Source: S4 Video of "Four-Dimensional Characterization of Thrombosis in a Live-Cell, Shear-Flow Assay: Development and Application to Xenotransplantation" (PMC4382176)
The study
The authors grow confluent pig aortic endothelial cells in microfluidic channels, perfuse them with human blood at 5 dynes/cm2 and 37°C, and image labelled blood cells to study clotting relevant to pig-to-human transplants.

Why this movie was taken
It shows one channel of GalTKO endothelium (lacking the Gal antigen, a target of human antibodies), for comparison with wild type; probably cell line 15502. The blood is heparinized and stained with calcein-AM, which labels platelets and leukocytes; the endothelium is not labelled. Each frame is an ImageJ 3D surface rendering of one 2D fluorescence image (100x, 100 ms exposure). x and y are image position (units not stated, probably pixels); height and colour appear to show fluorescence intensity (colour bar 0 to about 250), not measured thickness. Source images were taken every 30 s for 50 min; no clock is printed. Streaks can be artifacts. Flow direction is not stated.

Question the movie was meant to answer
Where, when and how much does labelled blood-cell signal change on GalTKO endothelium under flow?

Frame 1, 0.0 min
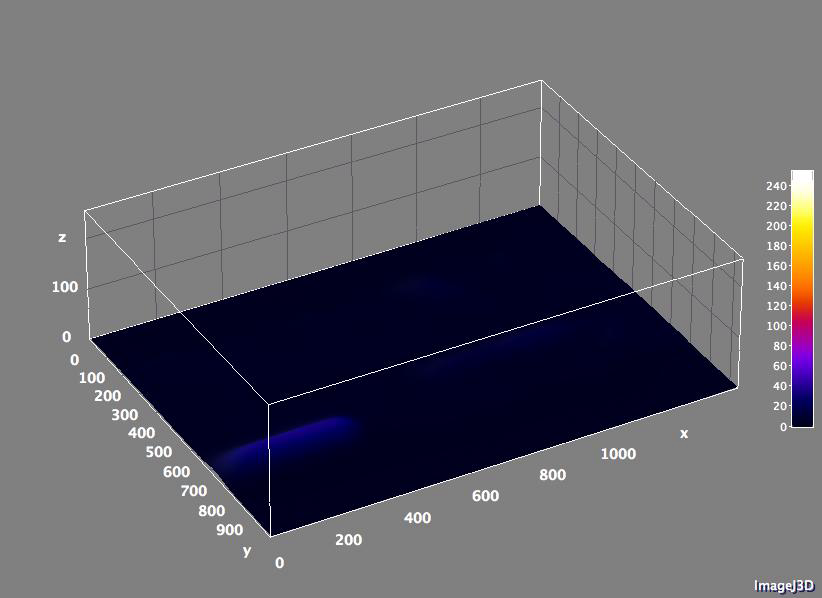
A confluent pig aortic endothelium, itself unlabelled, lines this channel while human blood flows over it. Platelets and leukocytes carry the signal because their esterases trap calcein. Healthy endothelium normally keeps platelets quiet with nitric oxide, prostacyclin and CD39, and restrains thrombin through thrombomodulin. Across species this barrier is known to weaken: human anti-Gal antibodies and complement activate pig endothelium, pig von Willebrand factor can engage human platelet GPIb, and pig thrombomodulin supports human protein C activation poorly. GalTKO cells remove the Gal target but not those other mismatches, and heparin limits thrombin and fibrin. The experiment therefore asks how far platelets and leukocytes still accumulate when Gal is gone.

At the start, the endothelium carries almost no detectable blood-cell signal, with intensity near zero across nearly the whole field. One elongated, smooth-sided signal reaches only about 40 to 60, and two much fainter ones lie elsewhere. The brightest is probably a labelled cell, perhaps a leukocyte, smeared along the flow axis as it passed during the 100 ms exposure; a stationary elongated deposit or an artifact remains possible. If it is a passing cell, it should be gone 30 s later. No compact, bright peak yet indicates a platelet aggregate.

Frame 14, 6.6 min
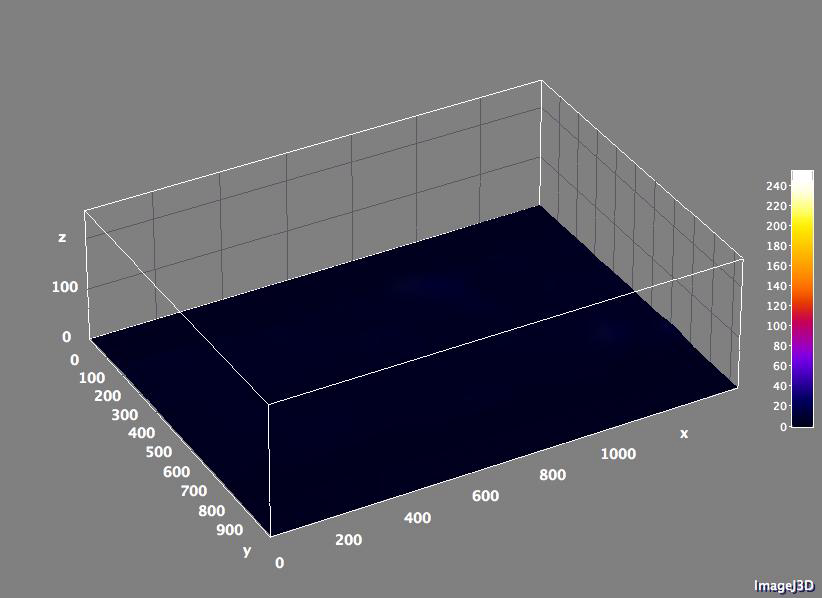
The GalTKO endothelium keeps human blood cells from building any aggregate over these first minutes, and the bright labelled bodies are in transit. The first elongated signal is gone by 1 min. A fainter streak with the same orientation lies further along the channel at that time, another crosses at 1.5 min, and both have vanished by 2 min. This supports cells smeared along the flow axis during exposure and rules out a lasting deposit at these sites.

Of the two faint signals noted at the start, one does not behave like a passing cell: it holds its place throughout without clearly growing. A second dim patch stays put from about 1.5 to 2 min. In the flat view of the same channel (S3 Video), both resolve into groups of small, sharp specks, and similar single specks lie scattered over the endothelium. They are therefore probably adherent single cells, mostly platelets, which this smoothed surface hides, rather than uneven background. Their number rises only slightly, from about 125-135 to about 155. A growing platelet aggregate should brighten as activated platelets release ADP and thromboxane and recruit more; neither patch does. The quiet probably reflects heparin and working endothelial inhibition together, but this channel alone cannot separate them from a simple lag before adhesion.

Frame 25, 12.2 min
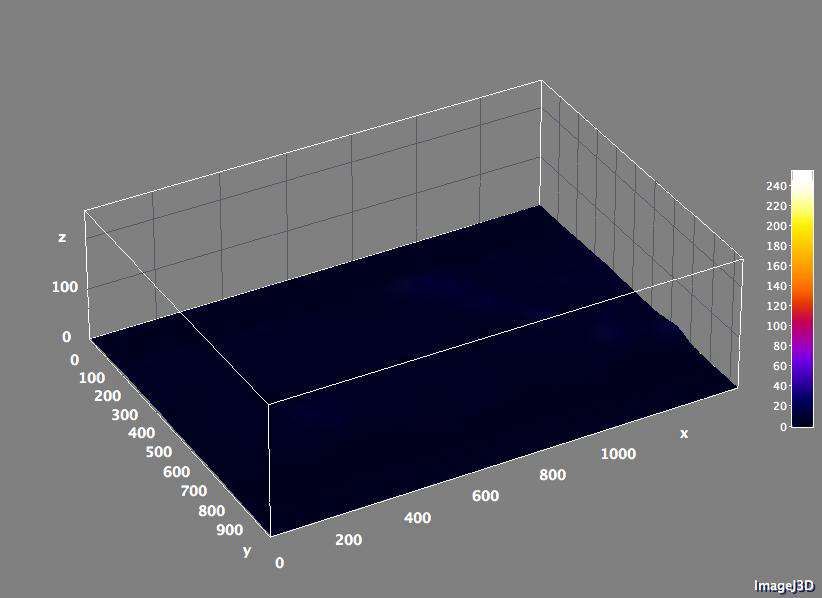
Single labelled cells, most likely platelets, are now settling on the GalTKO endothelium, although the signal is still very weak. The dim patch that had held its place lengthens into a faint oblique band, extending from one end and most evident from about 10 min. In the flat view of the same channel, the new end fills with small, sharp specks from about 9 to 10 min, and single specks across the field rise from about 155 at 6.6 min to about 265. Cell-by-cell adhesion therefore explains the spread better than fixed autofluorescence, defocus or background drift.

The second patch, near the field's edge, gathers specks too but brightens only slightly, and a third group becomes apparent, far from both, by about 11 min. Other signals are only passing: one at a far corner at about 10 min and a brighter elongated one at 11.7 min are each gone within 30 s.

Intensity stays near the bottom of the scale, with no compact peak. Platelets are adhering singly, without yet visibly recruiting others into a thick aggregate.

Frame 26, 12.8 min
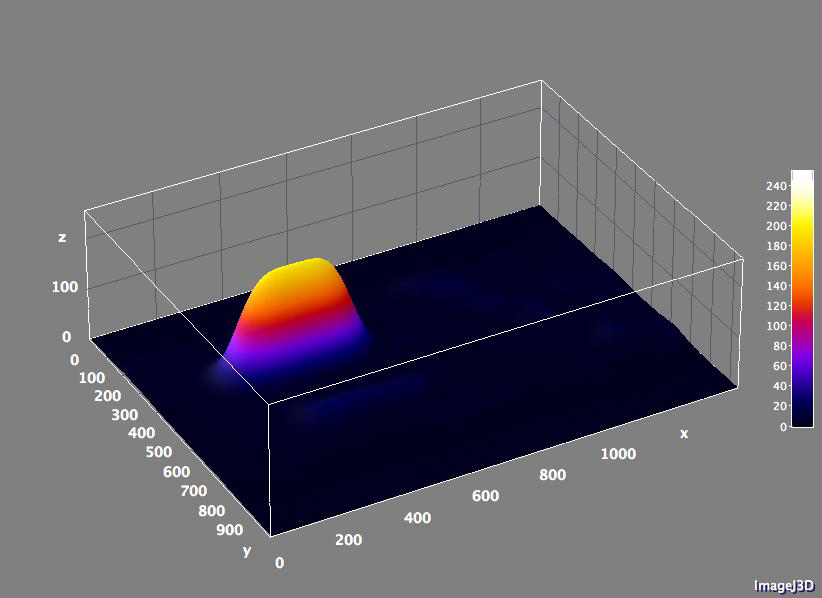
A brightly labelled body, probably a clump of blood cells released upstream, most likely crosses the GalTKO endothelium during this exposure. Endothelium with only scattered single cells 30 s earlier now carries a smooth, elongated, flat-topped signal near 200, several times brighter than anything before it. An object moving steadily through the 100 ms exposure would leave such an even ridge. In the flat view of the same channel the smear is about an eighth of the channel's width across, more than twice as wide as the other streaks. That favours a multicellular clump over a single leukocyte, although glare around a very bright cell could widen it. A much dimmer, narrower streak lies parallel to it, overlapping the region of the faint patch seen at 12.2 min, which supports smearing along a shared flow axis.

Firm arrest of a cell cluster within those 30 s is possible, but platelet-by-platelet growth to this intensity is unlikely without an earlier, smaller peak. The next frame should decide: a passing body will be gone, an adherent one will remain. The older faint band and edge patch barely change, so lasting accumulation remains slight.

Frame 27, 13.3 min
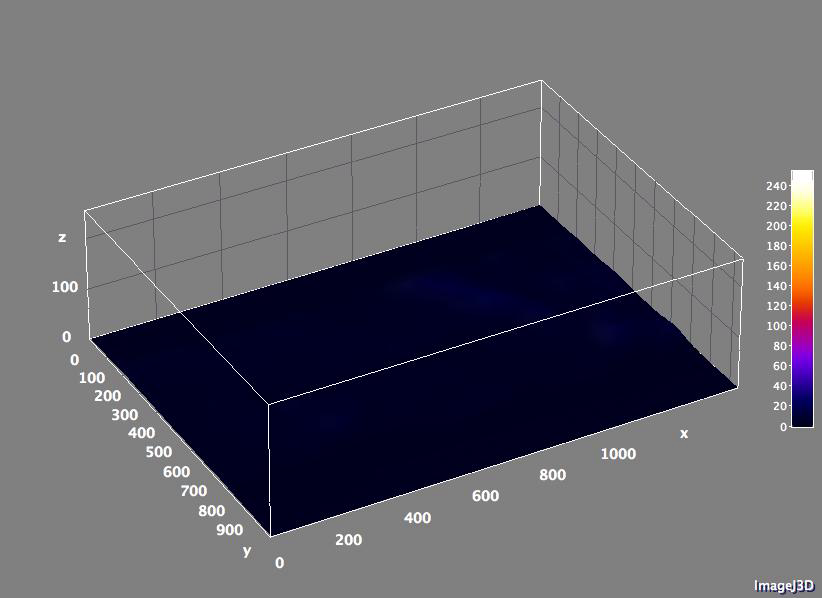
The bright body did not stay on the GalTKO endothelium. Thirty seconds later its site is back to near-zero intensity, with no residual peak or trail. This fits a clump of blood cells carried through during the exposure. A brief arrest followed by detachment within 30 s would look the same at this sampling rate, though the smooth ridge favours a moving body. Either way, no bond between the body and the endothelium, such as von Willebrand factor with platelet GPIb or selectins and integrins with a leukocyte, held it against flow, and it left no visible clump behind.

The dimmer parallel streak has also gone, leaving only the small faint patch seen there before, so a passing cell probably overlapped that patch at 12.8 min. The faint band, edge patch and this third patch all persist with little change. They are the densest of many groups of adherent single cells: in the flat view of the same channel, small specks, probably platelets, now number roughly 285 across the field. None is visibly building into an aggregate.

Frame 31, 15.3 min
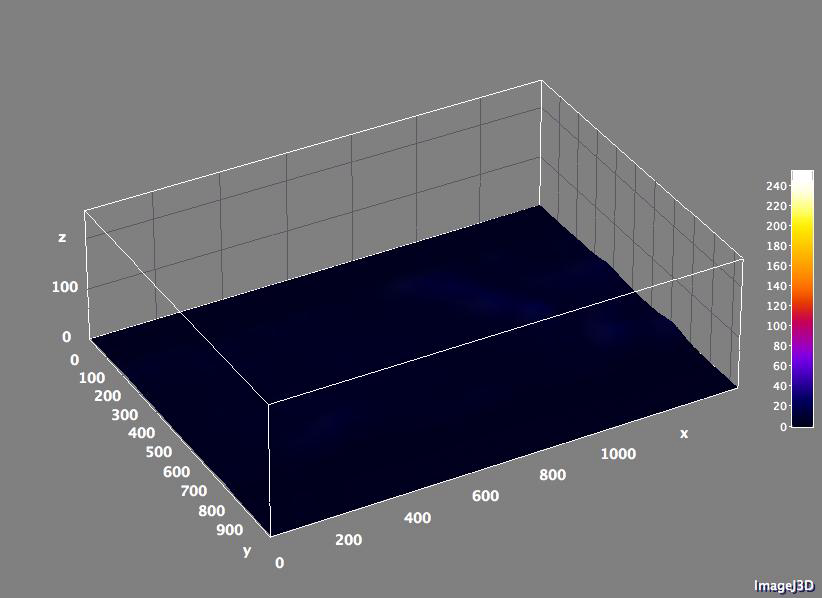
The GalTKO endothelium still lets the bright labelled bodies pass, while single cells, probably platelets, go on settling. Two bodies, probably leukocytes or small platelet clumps, seem to cross together at 13.8 min. They leave parallel streaks, the brighter only about 30 to 40, and both are gone by 14.3 min with no residue.

The older band persists and looks a little stronger at the end toward which it had been lengthening. It lies oblique to the transit streaks, so flow smearing does not explain it. In the flat view of the same channel, the band is a carpet of small specks that has thickened at this end, and scattered specks now exceed 300, so sparse cell adhesion accounts for it. The edge patch remains, and a second slight rise appears further along that edge by 15.3 min; a hazy elongated signal there fits a passing body better than a new deposit. The third patch becomes more diffuse, without brightening.

None of these sites forms a bright peak, so adhesion has not yet led to visible, self-amplifying platelet recruitment.

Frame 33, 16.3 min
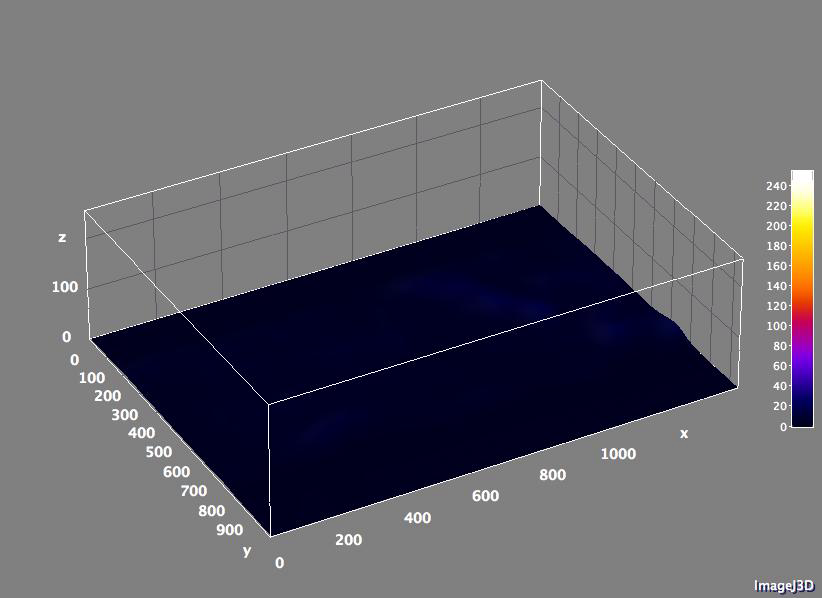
Flow carries another brightly labelled body past the GalTKO endothelium, and the endothelium does not hold it. At 15.8 min a smooth, elongated ridge of about 120 to 140 stands where there was almost no signal 30 s earlier, and by 16.3 min it is gone without residue. As at 12.8 min, it is probably a bright cell or small clump smeared during exposure, although a brief arrest and release cannot be excluded.

The faint sites change little. The oblique band persists and looks slightly patchier; in the flat view of the same channel it is made of many separate specks, consistent with adherent platelets, and single specks across the field reach roughly 350. Of the two slight rises along the field's edge at 15.3 min, the one farther from the edge patch has flattened, as expected of a passing body. The other stands out a little more as specks gather there. With no persistent bright peak, cells are still adding singly and self-amplifying platelet recruitment is not evident.

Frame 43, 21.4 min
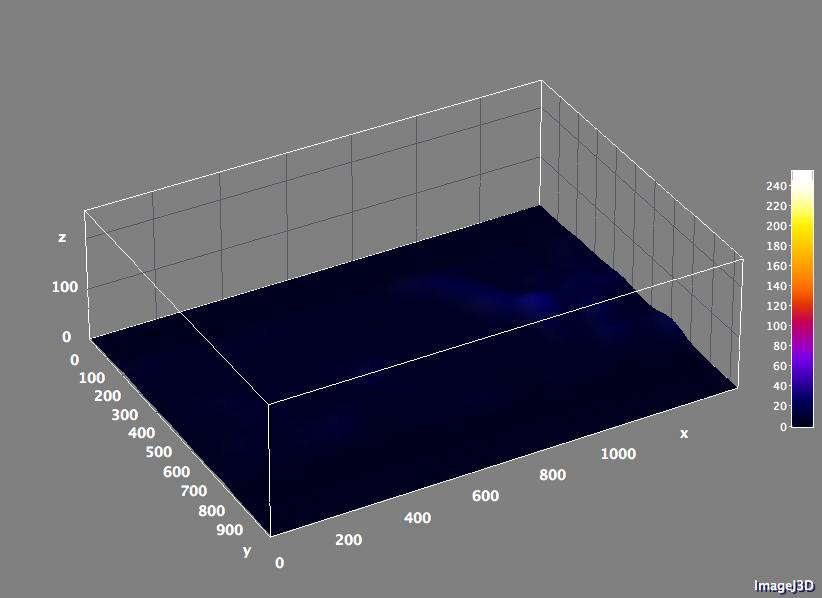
The GalTKO endothelium now concentrates labelled cells at one end of the oblique band, and quietly gains a second focus elsewhere. At the end of the band nearer the edge patch, a compact spot emerges by about 17.9 min, stays put and brightens slowly until 20.4 min, reaching roughly 40 at 21.4 min. In the flat view of the same channel, small specks pack together there, as expected if platelets adhere one by one, perhaps through von Willebrand factor or endothelial adhesion molecules. A faint streak crosses the spot at 21.4 min, so part of that last step is a passing cell.

The second focus lies far from the band, over endothelium nearly blank in this surface view. In the flat view a compact, slightly blurred body settles there at about 20.4 min, doubles the local signal within 30 s and holds its place. It stands out from the small single cells around it, so a leukocyte or small platelet clump has probably been caught, and may project above the sheet.

The edge patch persists without clear growth, and the third patch stays weak and diffuse. Single cells keep accumulating across the field, but recruitment into clumps is still local and slight.

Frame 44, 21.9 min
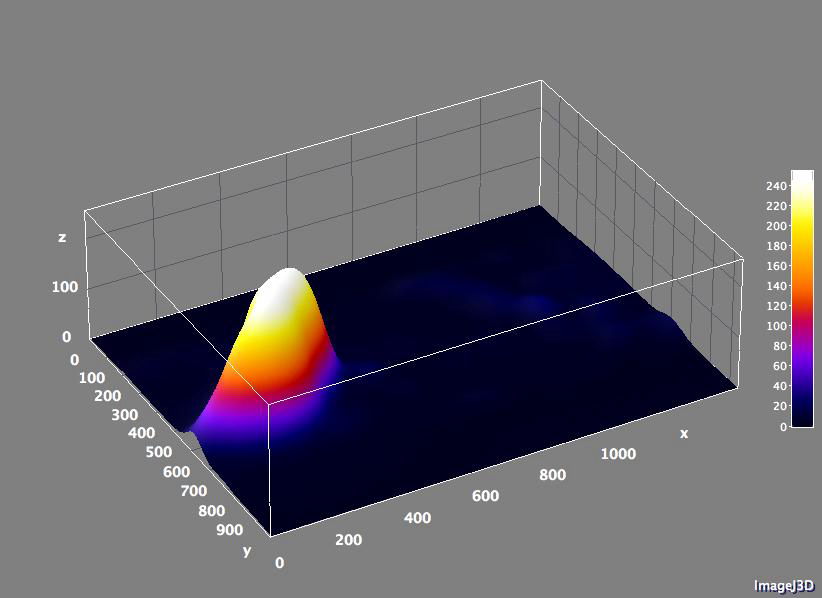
A very large blood-cell mass, most likely a fragment of thrombus shed upstream, is now over GalTKO endothelium far from the oblique band. The site was almost blank 30 s earlier, yet it now carries a broad peak near the top of the scale, the strongest signal so far. So sudden a rise fits a mass arriving whole rather than local platelet-by-platelet growth. In the flat view of the same channel it is irregular, spans nearly half the channel's width and has an outline several hundred times the area of a single adherent cell, so no single leukocyte could account for it. It is not drawn into a flow streak, so it was stopped or moving slowly during the 100 ms exposure. A thin strand links it to the small focus that settled at about 20.4 min, which suggests that the adherent cells there briefly tethered it. Only persistence in later frames would show firm adhesion.

Meanwhile the focus on the band dims to roughly 25 to 30 but stays in place. Part of its strength at 21.4 min was therefore the passing streak, leaving a small adherent core. The edge patch persists.

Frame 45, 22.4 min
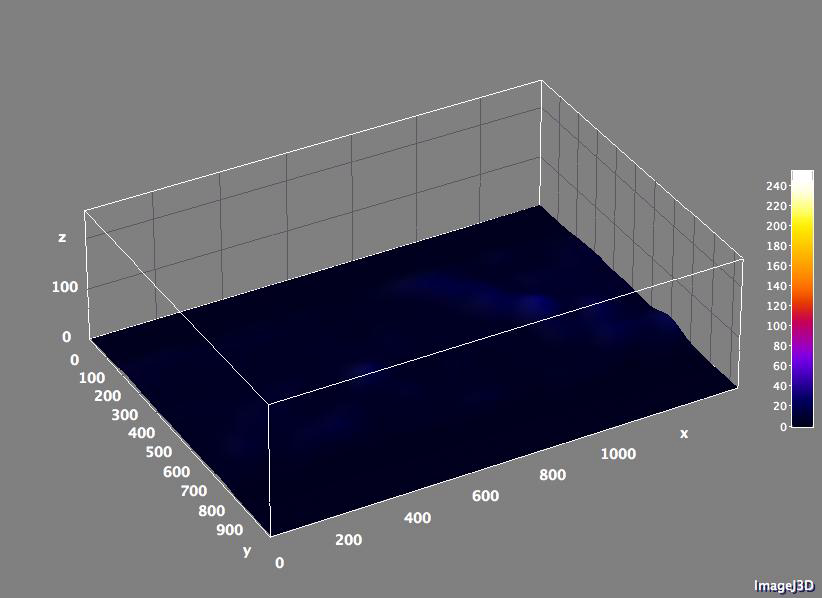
The GalTKO endothelium did not hold the large mass. Within 30 s its site has fallen from near the top of the scale almost to background, so stable arrest is ruled out. The thrombus fragment broke its tether or rolled on with the flow, and the peak at 21.9 min is not evidence of lasting adhesion.

A few very faint patches, barely above background, now lie around that site. The clearest is the focus that settled at about 20.4 min, before the mass arrived; in the flat view of the same channel it keeps its place and is slightly brighter than before. It therefore survived the passage and was not left behind by the mass. A second, blurred patch just beginning to show beside it could be newly tethered cells, but it needs to persist to count.

The focus on the oblique band stays in place at roughly 25 to 30, and the edge patch persists. Single cells carpet more of the endothelium than at the start, yet even the brightest arrival leaves no visible aggregate. Passing bodies, not accumulation, account for the large signal swings so far.

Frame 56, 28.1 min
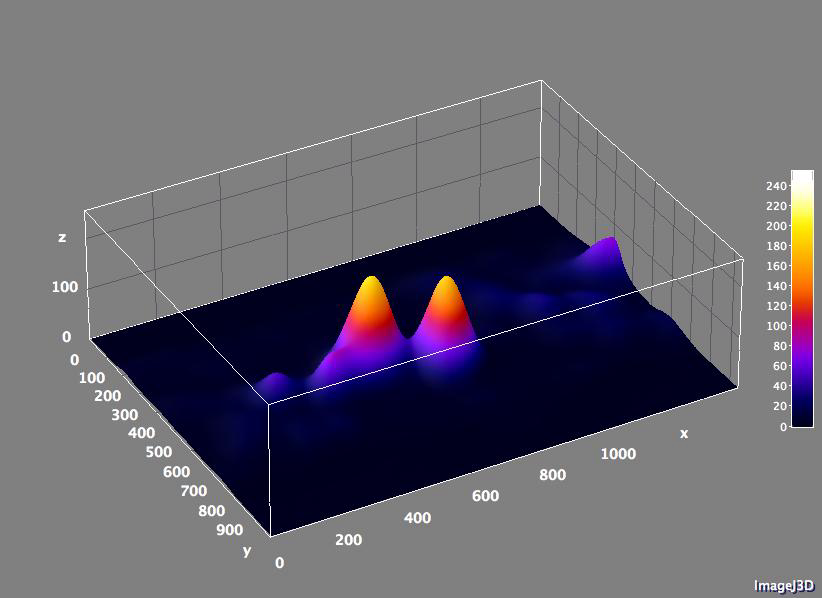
GalTKO endothelium now holds growing blood-cell clusters, the first convincing local accumulation in this channel. The focus that has held its place since about 20.4 min sharpens to about 60 by 25.5 min. A neighbour, only a faint blurred patch at first, jumps to about 90 at 27 min, and both climb to roughly 180 by 28.1 min. Height in this smoothed surface largely follows cluster size: in the flat view of the same channel, the first cluster stays about the same size from 25.5 to 27 min, then enlarges about sixfold within 30 s.

Such steps fit small platelet clumps caught whole by activated cells already there, more than steady addition of single platelets. Integrin αIIbβ3 bridged by fibrinogen, with ADP and thromboxane release, is the probable link; heparin makes thrombin a less likely main driver. Bright signal spreads from about 0.01% to 3% of the channel floor over this interval. The oblique band and its focus barely brighten, which argues against a global gain change. An arm and a small peak beside the first cluster suggest capture at its margins, but they and a new far-edge rise need to persist. An elongated signal over the band at 23.5 min was transient.

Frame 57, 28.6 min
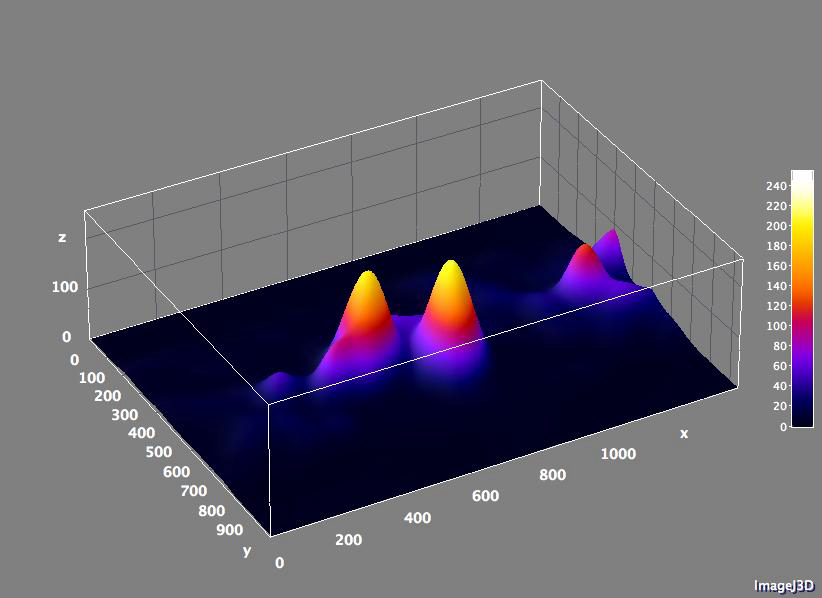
GalTKO endothelium keeps both blood-cell clusters against flow, and they still gain signal, though more slowly than in the steep rise before. The first edges up to about 190 and its neighbour to about 200. In the flat view of the same channel, the first enlarges by about a tenth while the second grows by about half, so cells or small clumps are still joining at its margin. The shoulder of the first cluster, a separate arm of caught cells, also strengthens. The signal between the clusters rises from near background to about 40 to 50, but it is the blurred streak of a body passing close by, slanted as if flow were being deflected around the clusters. It is not a platelet bridge.

The far-edge rise persists and sharpens, which favours adherent cells there. Beside it, near the end of the oblique band, a compact peak of about 110 appears where there was only faint signal 30 s earlier. It has a sharp outline and is not streaked, so a clump has arrived whole and probably been caught by cells already held there; persistence must confirm it. The small peak beside the first cluster stays without growing.

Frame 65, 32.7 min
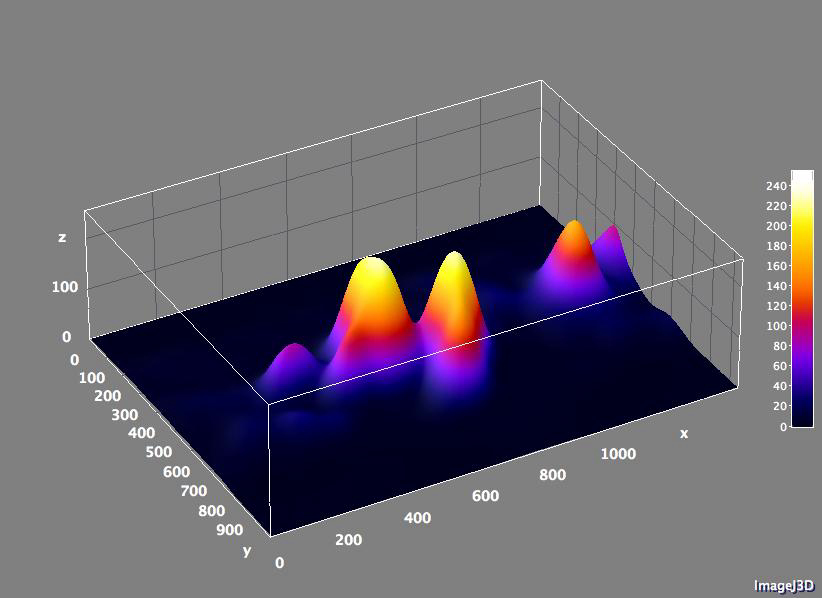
GalTKO endothelium now keeps blood-cell clusters at several sites, and they grow in bursts rather than steadily. The second cluster brightens to about 230 and broadens on one flank by 30.1 min, where a chain of clumps is caught toward the channel's side wall. The first then widens sharply within the next 30 s and reaches about 240 by 31.1 min, after which both level off. Such steps suggest clumps caught whole by activated platelets already there, with αIIbβ3-fibrinogen bonds as the likely link and P-selectin-PSGL-1 bonds if leukocytes take part. Slowed recruitment could explain the plateau; bright signal now covers about 7.5% of the channel floor, up from 4.4% at 28.6 min. Peaks this near the scale maximum may hide further gain.

The signal between the clusters at 28.6 min vanished within 30 s, as a passing body would. The gap fills again in this smoothed surface, to about 100, as the first cluster widens, but in the flat view of the same channel a dark gap still separates the two. They have grown toward each other without merging.

The compact peak near the oblique band persists at about 150, confirming retention. The small peak beside the first cluster roughly doubles to about 80, probably as more cells attach, while the far-edge site gains only slightly.

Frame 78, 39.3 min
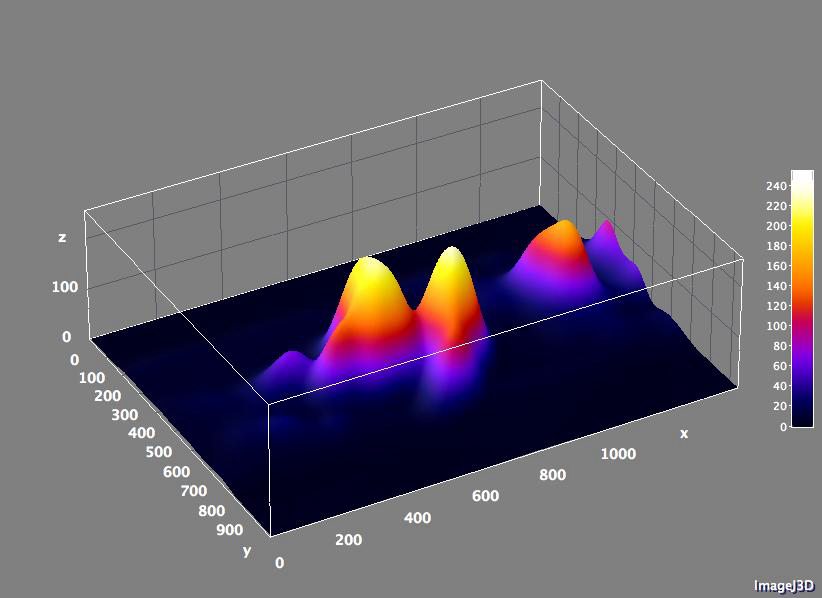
GalTKO endothelium keeps all its blood-cell clusters against flow, but accumulation shifts from rapid bursts to slow widening at the margins. Bright signal covers about 8% of the channel floor, against 7.5% at 32.7 min. The two main clusters stay near 230 to 245, with the first dipping slightly and recovering. The signal between them rises modestly to about 110 to 120, yet in the flat view of the same channel they remain separate. The dark gap narrows by more than half, to little more than the width of one adherent cell, so cells are adding to the facing flanks without bridging them.

The clearest gain is at the compact cluster near the oblique band. From about 34 min it stretches a broad shoulder toward the main clusters while its peak stays near 150 to 160, and its area grows by about a third. Cell attachment and drawing out by shear could both contribute. The far-edge site weakens, then sharpens again by 38 to 39 min and spreads along the edge, suggesting exchange of loosely held cells.

The small peak beside the first cluster falls from about 80 to 60. Its neighbours hold their signal, so uniform bleaching is unlikely, but fine detail across the field also softens, so slight defocus may add to any cell loss there.

